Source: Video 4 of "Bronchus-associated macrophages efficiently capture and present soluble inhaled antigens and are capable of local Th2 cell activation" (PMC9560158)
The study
The authors use two-photon microscopy of thick, precision-cut mouse lung slices, with flow cytometry, to compare macrophages and dendritic cells (DCs) near the bronchial airways and how each deals with inhaled material.

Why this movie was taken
It is a time-lapse follow-up to still images of the two cell types. The mouse carries two reporters: CX3CR1-GFP (green; bright cells are interstitial macrophages that the authors call bronchus-associated macrophages, BAMs) and CD11c-YFP (yellow; bright cells are DCs). 10 kDa TRITC-dextran (red), a soluble fluorescent tracer, was given by intranasal droplet about 2 h before the lung was removed. The slice was kept alive in culture. Single panel, rendered from a 32 µm z-stack; the printed clock (hh:mm:ss) runs from 0 to 30 min. The methods give a typical interval of 30 s between stacks. Scale bar 20 µm. No airway or other tissue structure is labelled.

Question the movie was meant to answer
How do the green and yellow cells behave relative to each other over time, and where is the red tracer?

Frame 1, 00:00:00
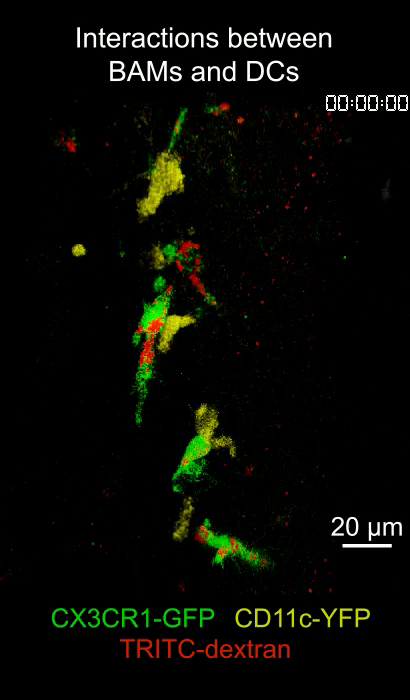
Two kinds of antigen-presenting cell share this stretch of lung tissue. The CX3CR1-GFP-bright BAMs are interstitial macrophages; in other work on mouse lung, such cells migrate little, take up more antigen than most lung DCs, and are often in direct contact with DCs around airways (PMC5964136). The CD11c-YFP-bright DCs typically sample antigen and can carry it to lymph nodes to prime T cells. The 10 kDa dextran was inhaled as a soluble tracer, so by two hours some had crossed or leaked past the epithelium, and cells had time to take it up by fluid-phase or receptor-mediated endocytosis. The movie now asks which cells hold the tracer, which move, and whether they meet.

At the start the dextran is unevenly shared. The large BAM and one dextran-rich cell with only weak GFP hold about 30% each of the displayed signal, in coarse patches that are probably endosomes and lysosomes; the lowest BAM holds less and the BAM between them only specks. The GFP-weak cell's identity is uncertain, and a further patch lies away from the file with hardly any reporter. The DCs show little or no dextran, whether they are compact or extending short arms. Several DCs lie directly against BAMs, close enough for membrane contact, although a projection through 32 µm can make cells at different depths appear to touch. The cells form a loose file, perhaps following an airway wall, which is not labelled. One frame cannot show whether these pairings last.

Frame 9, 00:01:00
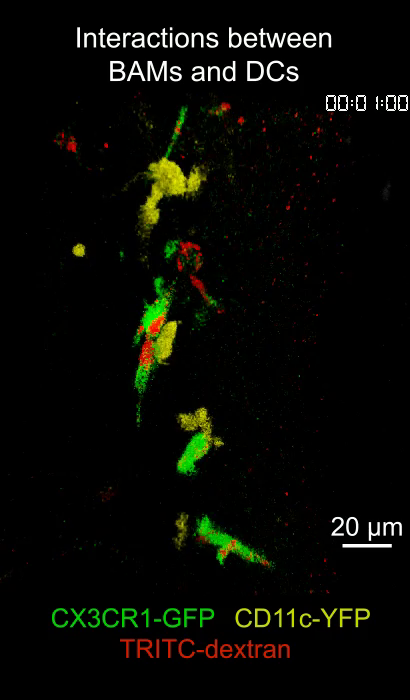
The DCs are remodelling their shape within tens of seconds, while the BAM bodies stay in place. The uppermost DC pushes out a broad lobe about 10 µm long, mostly in the second half of this minute, and keeps its opposite arm. The DC beside the large dextran-loaded BAM does the reverse: it withdraws its side arm and becomes a smooth oval lying along the BAM. Lower down, another DC shortens the arm that reaches past the neighbouring BAM and spreads a different lobe on its other side, while its stalk stays on the BAM's end. This speed fits actin-driven protrusion and actomyosin retraction, probably a form of local probing, since these DCs have not yet travelled far.

The BAMs are not rigid: the one under that lower DC draws in its ragged edge. Their dextran patches barely shift, and no DC visibly gains tracer despite the apposition. The lowest DC, a few micrometres from the lowest BAM, narrows from about 18 to 13 µm in length. The faint YFP patch near the dextran-rich, GFP-weak cell is lost, by retraction or by leaving the imaged depth.

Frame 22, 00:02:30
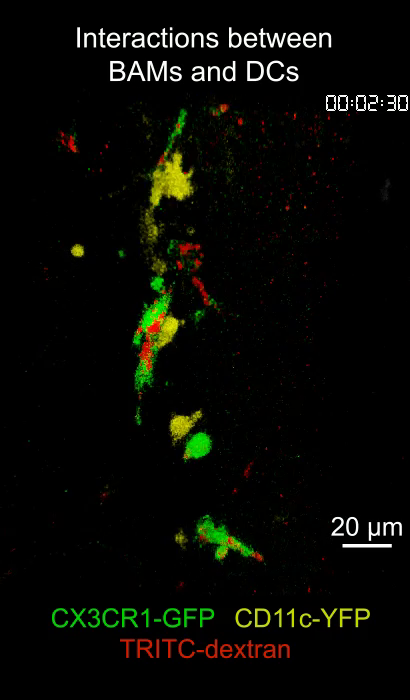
The DCs keep reshaping without leaving, so their contacts with BAMs are turning over at different rates. The uppermost DC enlarges its side lobe, folds it back into the body by 2:00, then puts out short spikes by 2:30. Its opposite arm dims and thins, while faint YFP extends about 20 µm to the tip of the large dextran-loaded BAM. This is probably a process reaching the macrophage, though a deeper second cell could look similar. The DC already beside that BAM shortens but stays against it, so this pairing has outlasted several shape changes.

Lower down, the contact is active on both sides. The DC loses its side arm by 1:30 but sits across the end of the neighbouring BAM until 2:00, and the BAM raises thin GFP-positive rims toward it around a dark gap, probably membrane ruffles. By 2:30 both have drawn in: the DC is compact with one short arm and at most a narrow contact, and the BAM has shortened from about 20 to 12 µm, probably through cortical contraction.

The lowest DC shrinks to a speck about 5 µm across without moving away, probably sinking out of the imaged depth. The other BAMs hold position, dextran remains mainly in BAMs and the GFP-weak cell, and no DC clearly gains it.

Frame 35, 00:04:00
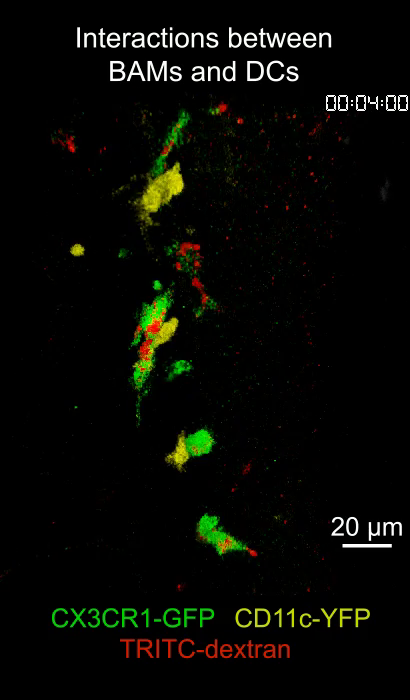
The DCs keep trading contacts around BAMs that barely move, and one now crawls along its partner. The lower DC stretches along the flank of the rounded BAM by 3:00, lies flat against it by 3:30, then gathers further down its side. Its body shifts about 10 µm in 90 s, fast enough for amoeboid, actomyosin-driven migration. The narrow contact noted earlier has thus become a broad one.

The uppermost DC withdraws its faint extension from the tip of the large BAM, far end first, and loses its spikes as its body elongates. That progression favours a process of this DC over a separate deeper cell. The DC beside the large BAM stays against it and spreads YFP along it at 3:30. The lowest DC disappears by 3:30, leaving the lowest BAM without a visible partner.

A small GFP-positive, dextran-poor body appears between these pairs by 3:00 and persists, probably a cell or process entering the imaged depth. The lowest BAM draws in a side branch, yet dextran stays in the BAMs and the GFP-weak cell, with no clear transfer to DCs.

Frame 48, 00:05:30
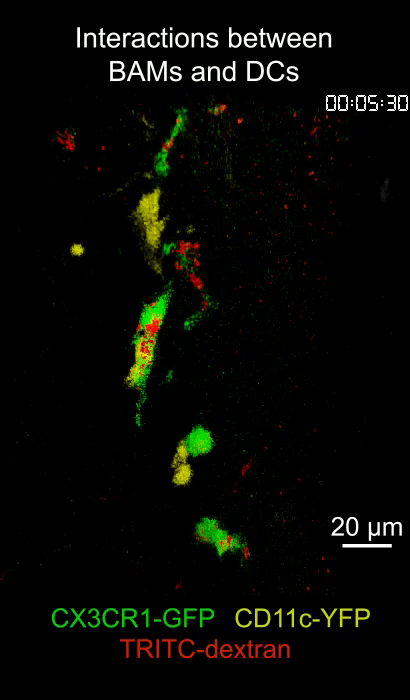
The DCs now travel across and between the BAMs rather than only reshaping against them. The DC beside the large BAM spreads across it by 4:30, gathers on the opposite flank by 5:00, then flattens downward along that side by 5:30. This shift of roughly 10-15 µm fits amoeboid crawling over or under the macrophage; the projection hides which. Its YFP overlaps dextran during the crossing, but the tracer keeps the BAM's pattern, so this is probably superposition rather than transfer.

The uppermost DC leaves the top BAM and moves a similar distance toward the large BAM, its tapered front nearing that cell's tip and the GFP-weak cell. The lower DC slides down its rounded BAM and pinches into two lobes joined by a narrow waist; only the upper one still touches, so the contact has narrowed without being lost.

The BAM bodies remain anchored, though the GFP-weak cell extends a GFP-positive, dextran-poor branch. The small GFP-positive body almost vanishes, so it was transient in the imaged depth.

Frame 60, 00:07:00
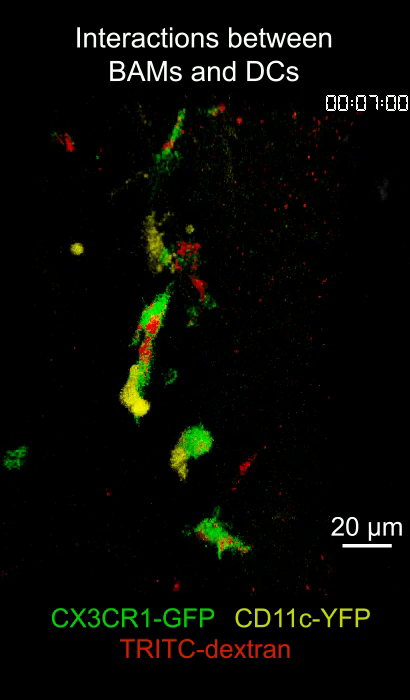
The DCs keep swapping partners while dextran stays with the macrophages. The DC crossing the large BAM stretches about 27 µm along it and already hooks around its tail by 6:00, gathers there by 6:30 and hooks again by 7:00, ending as a compact body with a rounded lobe, about 15 µm along in 90 s. It uncovers the BAM's dextran patches in their old pattern and carries no visible tracer away, which strengthens superposition over transfer.

The uppermost DC turns its front from the large BAM to the GFP-weak cell, meeting that cell's GFP-positive edge by 6:00. Its rear then draws in about 10 µm while the front holds, probably actomyosin contraction behind an attached front, although the cell also dims, so part may be slipping out of the imaged depth.

The lower DC's two lobes merge by 6:00 and it flattens back against its BAM. The lowest BAM pushes out spikes from 6:30, so these anchored macrophages can probe too. A dextran-free GFP-positive cell or process appears away from the file, faintly at 6:00 and brightly by 6:30, probably entering the imaged depth, and shifts toward the edge of the field.

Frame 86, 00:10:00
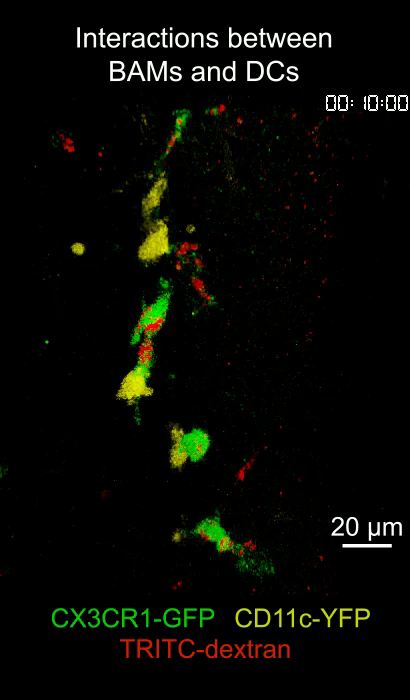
The DCs slow their travel but keep probing, and YFP-positive newcomers join the file. The uppermost DC draws in its rear by 8:00 and becomes a compact, brighter oval beside the GFP-weak cell by 8:30, whose GFP-positive edge then shrinks away from it. Above it, a second YFP body appears by 9:00 and lengthens to about 20 µm by 10:00, bridging toward the top BAM. Because the first DC does not shrink, this is probably another DC entering the imaged depth, although a faint link leaves a re-extended process possible.

The DC at the large BAM's tail unhooks, hooks again by 9:30, then spreads short spikes, all without leaving. The rounded BAM acts on its own partner: it spreads GFP across the middle of the lower DC at 8:30-9:00, over or under it, leaving YFP on both sides. It withdraws by 9:30, when the DC is a thin crescent, and by 10:00 the DC is full again along the flank, so both pairings last minutes.

The lowest BAM spreads a faint GFP sheet roughly 10-15 µm beyond its far end between 8:30 and 10:00, while its dextran patches stay near the sheet's base, so this is probably new lamellar protrusion rather than endosomes carried outward. At its other end a small YFP body appears at 9:00 where the lowest DC had faded, probably the same cell. Still no DC clearly gains tracer.

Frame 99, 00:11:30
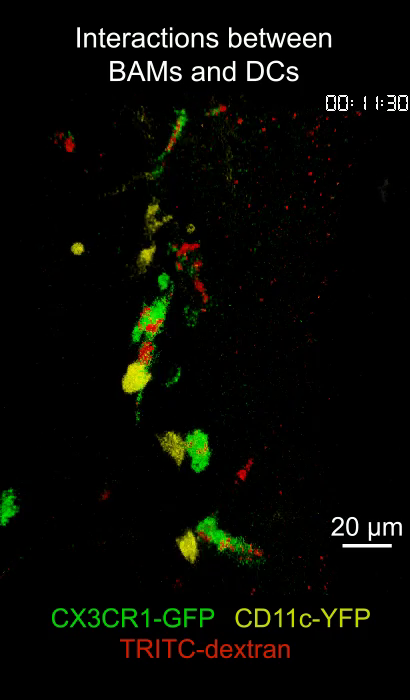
The rounded BAM remodels abruptly. By 10:30 it has a thin GFP-positive rim around a dark space, which sharpens by 11:00 to a ring about 7 µm across with a dark core of 4-5 µm, and becomes a solid lobe by 11:30. A simple bleb should fill with cytosolic GFP at once, so this was probably an actin-driven cup or sheet that closed and collapsed, as in the ruffle-to-cup sequence of macropinocytosis described in cultured macrophages (PMC4310286), or a transient vacuole. Wrapping around an unlabelled object is possible, but no cargo is visible. Its partner DC slides along the flank, then swings outward, leaving a narrow contact.

The DC at the large BAM's tail withdraws its spikes and rounds up, still attached. The two upper DCs fade and shrink, probably moving out of depth, and the bridge to the top BAM is lost. Meanwhile the small YFP body becomes a full DC, about 14 µm long, beside the lowest BAM. That BAM's faint sheet pulls back as dextran patches line up toward its far end, probably endosomes moving outward.

A GFP-positive, dextran-free cell returns at the edge of the field and shifts about 10 µm along it, so some CX3CR1-GFP cells are probably motile; this one may be a monocyte, though the field edge cuts it. Dextran stays in the BAMs and the GFP-weak cell.

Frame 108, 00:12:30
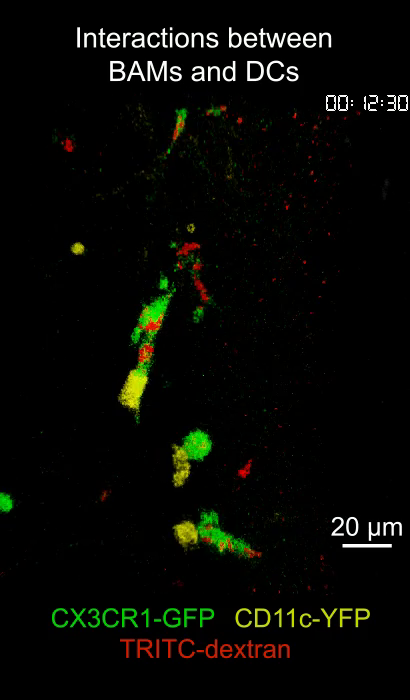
The DCs keep hold of their BAMs by reshaping around them, and the lower BAM pulls in the lobe left by its cup or vacuole. That BAM becomes a sphere by 12:00 and stays so, probably through cortical contraction. No dark space returns, so any large vacuole has collapsed or shrunk, and no new dextran compartment marks uptake. Its partner DC swings back to the flank, sends a thin process downward by 12:00, then fills it into a lobed column, restoring a broader contact.

The DC at the large BAM's tail pushes out a leading lobe and slides about 5 µm along the tail, uncovering macrophage behind it. The lowest DC narrows, then gathers against its BAM, which raises a short side lobe.

The two upper DCs fade without moving sideways and are gone by 12:30. The top BAM's lower tail fades too, so departure from the imaged depth, perhaps partly by local tissue shift, is likelier than crawling away. Dextran distribution is unchanged.

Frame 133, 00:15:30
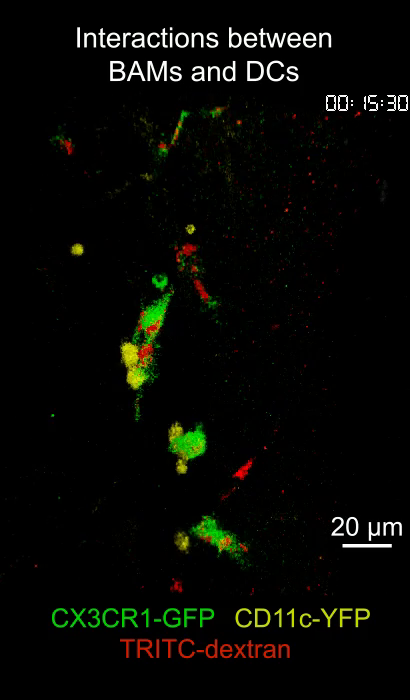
The DCs reverse and renegotiate their contacts, and the BAMs take a more active part. The DC on the large BAM's tail shuffles along it until 14:30, then sends a narrow lobe back up the flank and fills it by 15:30. Its body climbs roughly 10 µm from where it began and uncovers the tail. This back-and-forth looks like crawling confined to one macrophage surface. It now lies beside a dextran patch, yet gains no visible tracer.

The rounded BAM loses its sphere after 14:30, again spreading GFP across the middle of its partner DC so that YFP shows above and below. The macrophage probably protrudes over the DC, though projection hides the order in depth. At the large BAM's upper tip, a GFP knob becomes a ring 5-6 µm across at 15:30, resembling the earlier cup or vacuole, again without visible cargo.

The lowest DC separates narrowly from its BAM by 13:30, then dims and shrinks from about 15 to 7 µm, probably sinking partly out of the imaged depth. A dextran-loaded, reporter-negative body nearby, faint since the first minutes, brightens and lengthens from about 8 to 13 µm, so tracer is not exclusive to GFP-bright cells. A motionless YFP-positive speck near the GFP-weak cell brightens as well, so a slow shift of the imaged depth may explain part of this.

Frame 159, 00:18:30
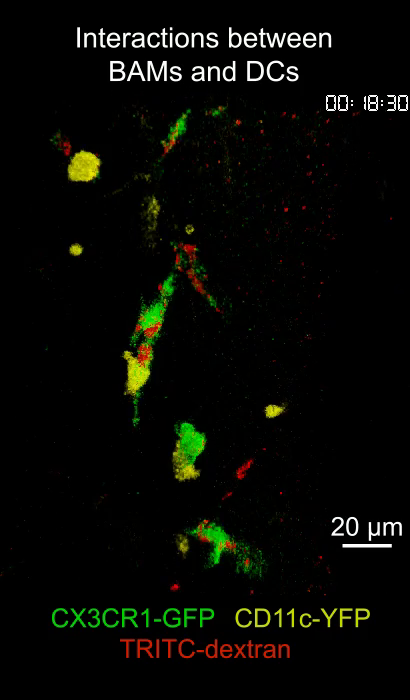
More DCs enter the imaged tissue while the resident pairings keep being renegotiated. A bright YFP cell appears at 17:00 as a sliver about 30 µm from the top BAM, beside a dextran patch with hardly any reporter, elongates, then rounds to about 13 µm by 18:30. It carries no visible dextran and probably crawled in from another depth. A smaller DC emerges to the side by 17:30. Faint YFP gathers beside the GFP-weak cell until 17:30, then lies higher and elongated, perhaps an upper DC returning.

The large BAM's ring fills within 30 s, by 16:00, and the knob rejoins the body by 18:30, so this cup or vacuole was also brief. A dextran speck sits at its base from 16:00 and may be an endosome; new uptake is not shown. Its DC slides tailward by 16:30, then partly back.

The rounded BAM's DC abandons the upper flank by 16:30; the BAM spreads faint GFP upward at 17:00, then fills it into a lobe. By 18:30 the BAM also spreads faint GFP down across its DC. The lowest DC stays small and dim, and its BAM puts out a side branch at 18:00-18:30. DCs still gain no clear dextran.

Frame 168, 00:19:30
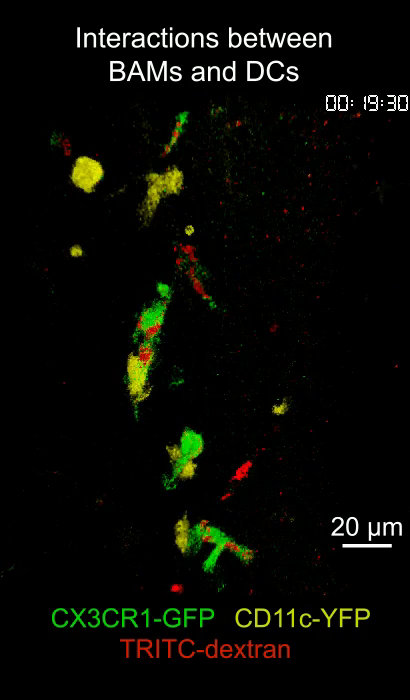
The rounded BAM now reaches across its partner DC, so the macrophage is actively reshaping this contact. Its upper lobe sinks as GFP spreads downward by 19:00. By 19:30 a narrow process about 15 µm long crosses the DC and extends beyond it, leaving YFP on both sides. This is probably actin-driven protrusion over or under an intact DC, since projection alone could make the DC look divided.

The faint upper DC brightens, draws up its lower end and sprouts thin arms by 19:00, then fills one side into a broad lobe just short of the top BAM. Probing as it re-enters the imaged depth would explain both changes.

The lowest DC brightens and lengthens to about 16 µm, closing against its BAM, whose side branch curls at 19:00 and then forks. The large BAM's tip narrows into a knob again, while its DC stretches tailward. Dextran still sits in the macrophages and the GFP-weak cell, so renewed contact brings no visible transfer to DCs.

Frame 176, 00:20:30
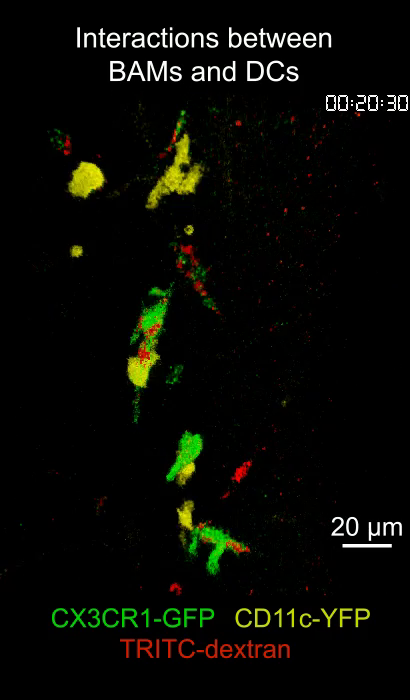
The returning upper DC restores its contact with the top BAM. It raises a narrow arm to that cell's dextran-bearing tail by 20:00, then extends and sharpens it by 20:30, reaching about 35 µm in total length. A dark gap about 4 µm across opens at the arm's base, probably between arm and side lobe, though a vacuole is possible; it holds no visible dextran.

The rounded BAM's thin process fills into a thick wedge, so the macrophage consolidates its reach. Its partner DC loses the upper portion and remains as a small lobe beneath, having retracted or been covered.

The large BAM's DC contracts from about 20 to 12 µm, mostly after 20:00, exposing the BAM's thin tail without detaching. The lowest DC gathers upward, trailing a fading lower end, as its BAM extends a short second branch. The small side DC nearly vanishes by 20:00, probably leaving the imaged depth. Dextran stays with its original holders, even beside the new DC arm.

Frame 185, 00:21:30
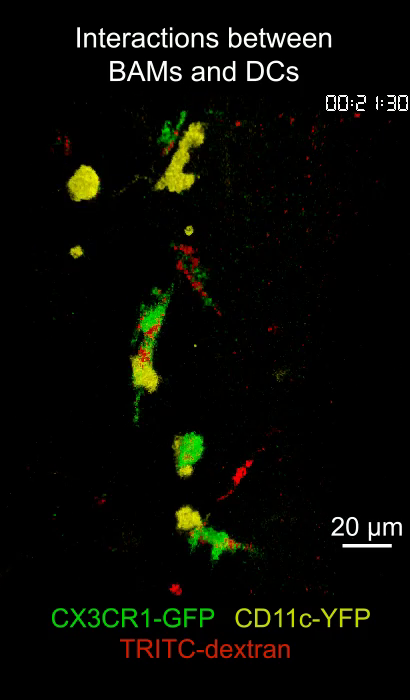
The upper DC strengthens its contact with the top BAM by shifting its whole body toward it. Its arm advances about 5 µm along the BAM's dextran-bearing tail by 21:00, then thickens to a blunt tip, while the opposite end draws in about 8 µm. That pairing suggests actin-driven protrusion in front and actomyosin contraction behind. The dark gap opens outward into a notch, so it was a space between arm and lobe, not a vacuole. The top BAM gains a GFP-positive lobe beside the arm, by protrusion or by entering the imaged depth.

The rounded BAM holds its wedge until 21:00, then withdraws it by 21:30. YFP already reappears on its upper flank at 21:00, so its partner DC was probably at least partly hidden rather than fully retracted.

The large BAM's DC briefly spreads upward, then gathers on the other flank. The lowest DC rounds up, still touching its BAM, as that BAM shortens its branches. Dextran keeps its original holders.

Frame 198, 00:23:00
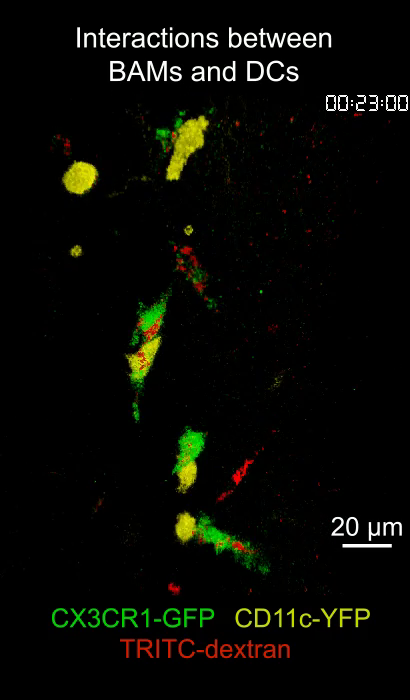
The DC on the large BAM climbs back up its partner, giving the clearest test yet of superposition. It leaves the tail after 22:00, straddles a dextran patch by 22:30 and becomes a spindle across it by 23:00, about 7 µm higher. The patch lies within the YFP outline but keeps its place in the BAM, so the DC has probably crawled over or under it without taking tracer.

The rounded BAM's DC gathers from two parts into one. YFP leaves the upper flank by 22:30 as the lower lobe grows to about 12 µm, supporting one partly hidden cell; the BAM keeps a thin edge along it.

The lowest DC probes toward that neighbouring DC at 22:00, stops a few micrometres short, then rounds up by 23:00. Its BAM withdraws a side branch and lengthens its far end, probably redirecting protrusion.

The upper DC pulls in its side lobe by 22:00, then broadens beside the top BAM as its rear follows.

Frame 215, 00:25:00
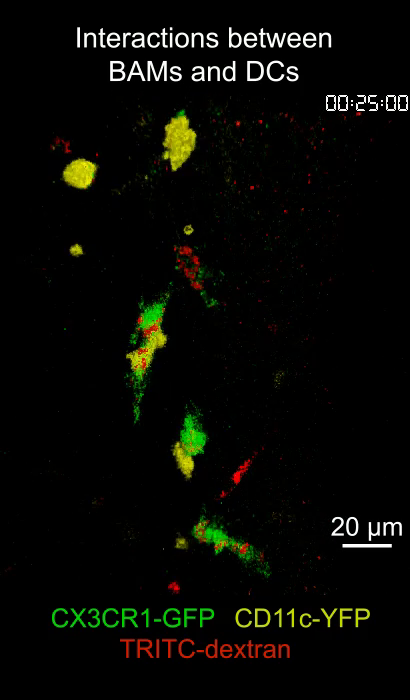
The DCs end one contact and rebuild two others, while the dextran keeps its place in the BAMs. The lowest DC draws away from its BAM by 24:00 and fades from about 12 to 6 µm, probably sinking out of the imaged depth, as it did before returning earlier. The BAM raises a brief spike at 24:00 where contact was lost, and dextran now stands out at that end, probably uncovered or shifted within the cell rather than newly taken up.

The DC on the large BAM gathers on one flank at 23:30, then sends a lobe upward across the macrophage by 24:00 and thickens it into a dumbbell around the dextran patches. The rounded BAM's DC moves back onto the flank by 23:30 and spreads into a continuous column, as the BAM extends a faint upper tip.

The upper DC shortens from about 30 to 22 µm and broadens toward the top BAM, whose GFP nearly vanishes, probably hidden beneath it, although BAM retraction or loss of depth could contribute.

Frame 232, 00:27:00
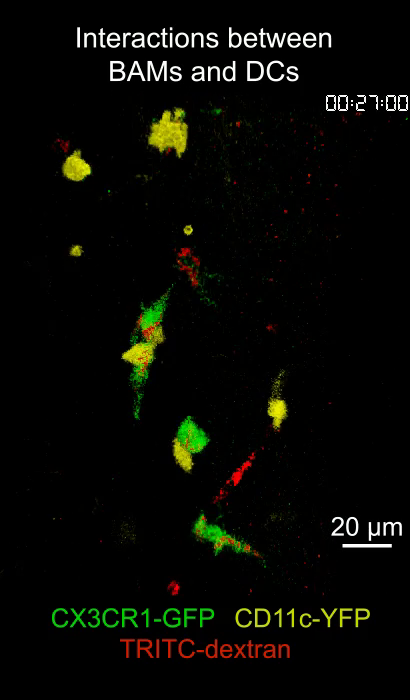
A DC comes into view beside the file, and the resident pairings shift again. It begins as faint YFP, lengthens by 26:00, then by 26:30 forms a bright compact body about 13 µm further down with a thin, dim tail behind. The body sits where the small side DC vanished at about 20:00, so this may be the same cell returning rather than a new one. Its polarised form suggests crawling up from another depth, body first. It heads toward the dextran-loaded, reporter-negative body but carries no visible tracer.

The upper DC sends up a narrow tip at 25:30, adds a side lobe at 26:00 and broadens to about 16 µm with several blunt fingers by 27:00, probably probing in several directions. The top BAM stays largely out of view. The rounded DC nearby, otherwise nearly stationary, raises a small bud.

On the large BAM, the DC pulls its dumbbell into one body by 25:30, then points outward, leaving a dimmer lobe over the opposite flank. The dextran patches keep their place. The rounded BAM withdraws its upper tip while its DC holds on. The lowest DC disappears by 26:00, and its BAM shortens at the far end.

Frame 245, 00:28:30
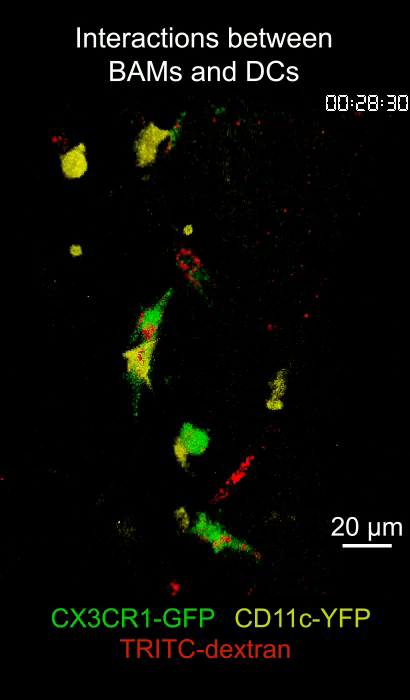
The upper DC uncovers the top BAM and grips it by a single arm. It keeps its fingers until 27:30, then pulls them in and shifts its body about 10 µm away by 28:30, while the remaining arm touches the BAM's GFP- and dextran-bearing edge. That edge was therefore probably hidden rather than retracted, and the DC leaves without visible tracer. The rounded DC extends its bud toward a nearby dextran patch by 28:00, then shortens it.

On the large BAM, the DC merges its two lobes by 27:30, then draws in the upper one and points down the tail, exposing dextran patches still in place. The rounded BAM's DC thins and fades along the flank, probably partly covered.

The side DC pulls its lower end back about 8 µm and dims to a small bright end with a faint tail, so its approach to the dextran-loaded body was not sustained. The lowest DC returns faintly beside its BAM from 28:00, supporting movement in depth. The GFP-weak cell gathers its GFP branch against its dextran patches, suggesting a low-expressing macrophage.

